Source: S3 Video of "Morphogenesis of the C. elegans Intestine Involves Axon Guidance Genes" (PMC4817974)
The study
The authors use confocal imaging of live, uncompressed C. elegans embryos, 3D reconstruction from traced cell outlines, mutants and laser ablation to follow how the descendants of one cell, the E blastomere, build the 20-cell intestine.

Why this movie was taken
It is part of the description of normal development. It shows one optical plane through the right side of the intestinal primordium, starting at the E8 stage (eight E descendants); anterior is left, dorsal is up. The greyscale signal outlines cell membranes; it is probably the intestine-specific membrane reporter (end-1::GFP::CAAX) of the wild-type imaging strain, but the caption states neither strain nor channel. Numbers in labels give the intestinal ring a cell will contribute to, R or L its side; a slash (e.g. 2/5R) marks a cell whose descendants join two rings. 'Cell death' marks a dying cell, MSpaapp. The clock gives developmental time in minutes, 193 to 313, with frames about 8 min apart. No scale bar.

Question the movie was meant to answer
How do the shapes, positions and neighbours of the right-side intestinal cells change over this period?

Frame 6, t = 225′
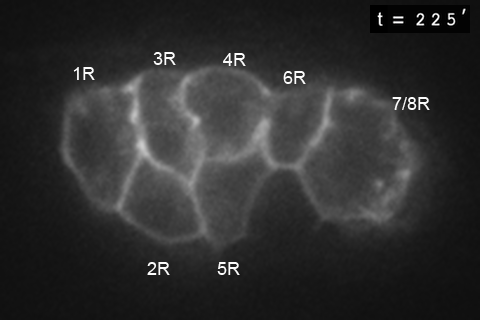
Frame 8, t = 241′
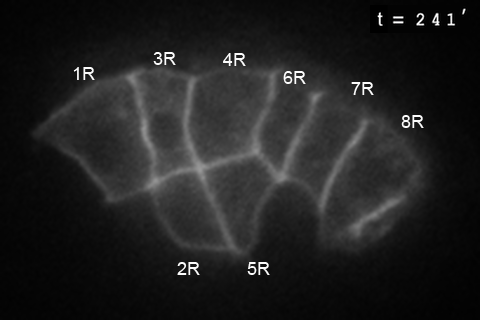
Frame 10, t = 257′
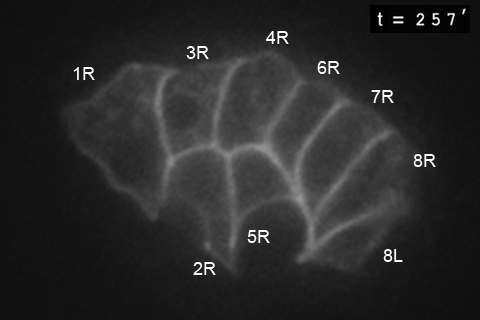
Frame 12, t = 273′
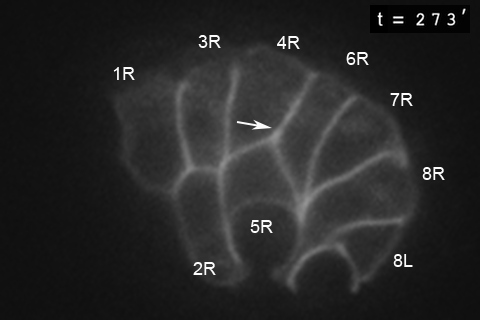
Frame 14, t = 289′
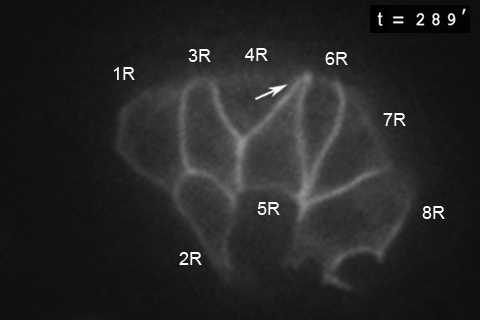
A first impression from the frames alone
5R opens the young sister border and leaves the older non-sister border intact. Seen: 5R splits the 4R-6R border made at the latest division, while the 3R-4R border inherited from the pre-division 1/3R-4/6R contact stays continuous throughout. At 225' the middle of 4R-6R is still indistinct. By ring order, 2R must likewise part the sisters 1R and 3R. 3R also ends the contact between sisters 2R and 5R. Inference: a newly made cytokinetic interface may be less adhesive or still carry division remnants, making it the preferred path. The neighbour exchange before division would then also set which borders are old and resistant. Geometry alone could explain the same choice.

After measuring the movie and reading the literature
Gut cell wedges between sisters; cause still open
In the forming worm gut a lower cell pushes up between two sister cells and leaves the neighbouring non-sister border whole, but that border is only about 24 minutes older, and neither border age nor cell layout alone is shown to choose the path.

What cannot be tested comes first. Whether border age or sister status directs the insertion needs adhesion, tension or altered division timing; this movie has a membrane outline in one embryo. The layout explanation could be tested and failed on one of two sides.

The worm gut forms two layers and then becomes a single row, because the int5 and int2 cells climb from below. The first reader saw 5R part the sisters 4R and 6R while the non-sister border 3R-4R stayed whole. That is correct (1 of 1 insertion here). The 4R-6R border is complete at 233', 32 px at 281' and gone at 289'; 3R-4R is never broken, although it shortens from 97 to 55 px and recovers. The path repeats in 2 of 3 movies opened. Of four right-side sister borders, two are split by a rising cell; of two non-sister roof borders, none is.

"Old against young" overstates the contrast. 1/3R and 4/6R are still apart at 193', touch by about 201' and share 69 px at 209', so the inherited border is only about 24 minutes older. The sister border is dimmer at 233' (20 against 47), which would suit a weak new interface, but equal by 249', and 1R-3R, also a sister border and later split, is brightest at 233'. Brightness is not adhesion.

Layout looked sufficient on the right: 4R-6R rests inside 5R's upper edge and 3R-4R on the 2R/5R corner. On the left of the reference reconstruction it is not. There 5L touches 3L, 4L and 6L, so both borders rest on it, yet only the sister border opens. At 241' 1R-3R also stood at 2R's corner. Layout therefore permits the path but does not choose it. The authors' protrusion is already at the 4L-5L-6L vertex at 265', and int3 and int4 constrict in order. I favour a cell- and position-specific programme as cause; that is inference.

The source paper already says that 4L and 6L are sisters separated by 5L and that paths appear invariant. What remains new is only the untested age or sister rule. Published work weakens the remnant version: midbodies of this division reach the midline in about 30 minutes. It leaves a sister-specific version open: early PAR-3, PKC-3 and HMR-1 puncta lie between non-sister cells, though they move to the midline before insertion.

Verdict: a real, already described event. The age explanation is poorly favoured; a lasting sister/non-sister difference is possible, about one in ten.

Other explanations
1. Layout alone (about 15%): for, right side of one embryo; against, left side.
2. Sister versus non-sister molecular identity (about 12%). For: PAR-3/PKC-3 puncta, with HMR-1, lie between NON-sister cells early, and on the left, where layout offers both borders, the sister one opens. Against: the puncta move to the midline at polarisation, which the source dates to about 257', before insertion at about 273'; nothing shows a residue.
3. Young interface weak or with division remnants (about 5%). For: 4R-6R is dimmer at 233'. Against: age gap only about 24 min; contrast equal by 249'; in S4 1R-3R is opened from 289', over an hour after division. E8-E16 midbodies reach the midline over about 30 min, midzone microtubules last just over 25 min, and HMP-1 is at furrow and midbody.
4. Single-plane or focus artefact (about 3%): against, Fig 4A and 4C and the reconstruction agree.
EFN-4 could be part of a cell-specific programme: EFN-4-GFP is in int2, int5 and int8 cells at 241', but int5 insertion is reported without apparent defect in efn-4, mab-20 and sax-3.

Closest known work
Nearest: PMC4817974 (source; opened in part): same cells, sisters separated, invariant path. Left as new: only the untested idea that border age or sister status sets the path, plus my count that the two borders differ by about 24 min.
PMC9845746 (opened by search terms): same tissue; PAR-3/PKC-3/HMR-1 puncta on non-sister membranes; no link to the insertion path in passages read.
PMC6983721 (opened by search terms): midbody migration and delayed abscission after E8-E16; not about the path.
PMC6023609 (opened by search terms): mouse gut organoids, neighbour wedges between sisters during cytokinesis because of cell shape; here insertion is about 48 min later, through a complete border.
PMC3764189 (opened by search terms): lamellipodia-led intercalation in pharynx and valve, including separation of pm4L from its sister; no age rule in passages read.
PMC5702049 (search abstract only): 30% of organoid sisters lose contact.

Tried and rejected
My own first claim that layout alone sets the path: withdrawn, it failed on 1 of 2 sides. Border brightness as a stand-in for weakness: rejected. Large age difference: rejected, about 24 min. Sister status as a sufficient rule: not established; 7R-8R persists but no riser lies beneath it. 'Old border static': rejected, 3R-4R shortens and recovers. Repeated frames or saturation as cause: rejected. Mutants that change the int5 path: none found in the passages read; int5 insertion reported normal in efn-4, mab-20, sax-3, and in unc-5, unc-6 and madd-2. Two targeted searches found no sister-versus-non-sister path rule.

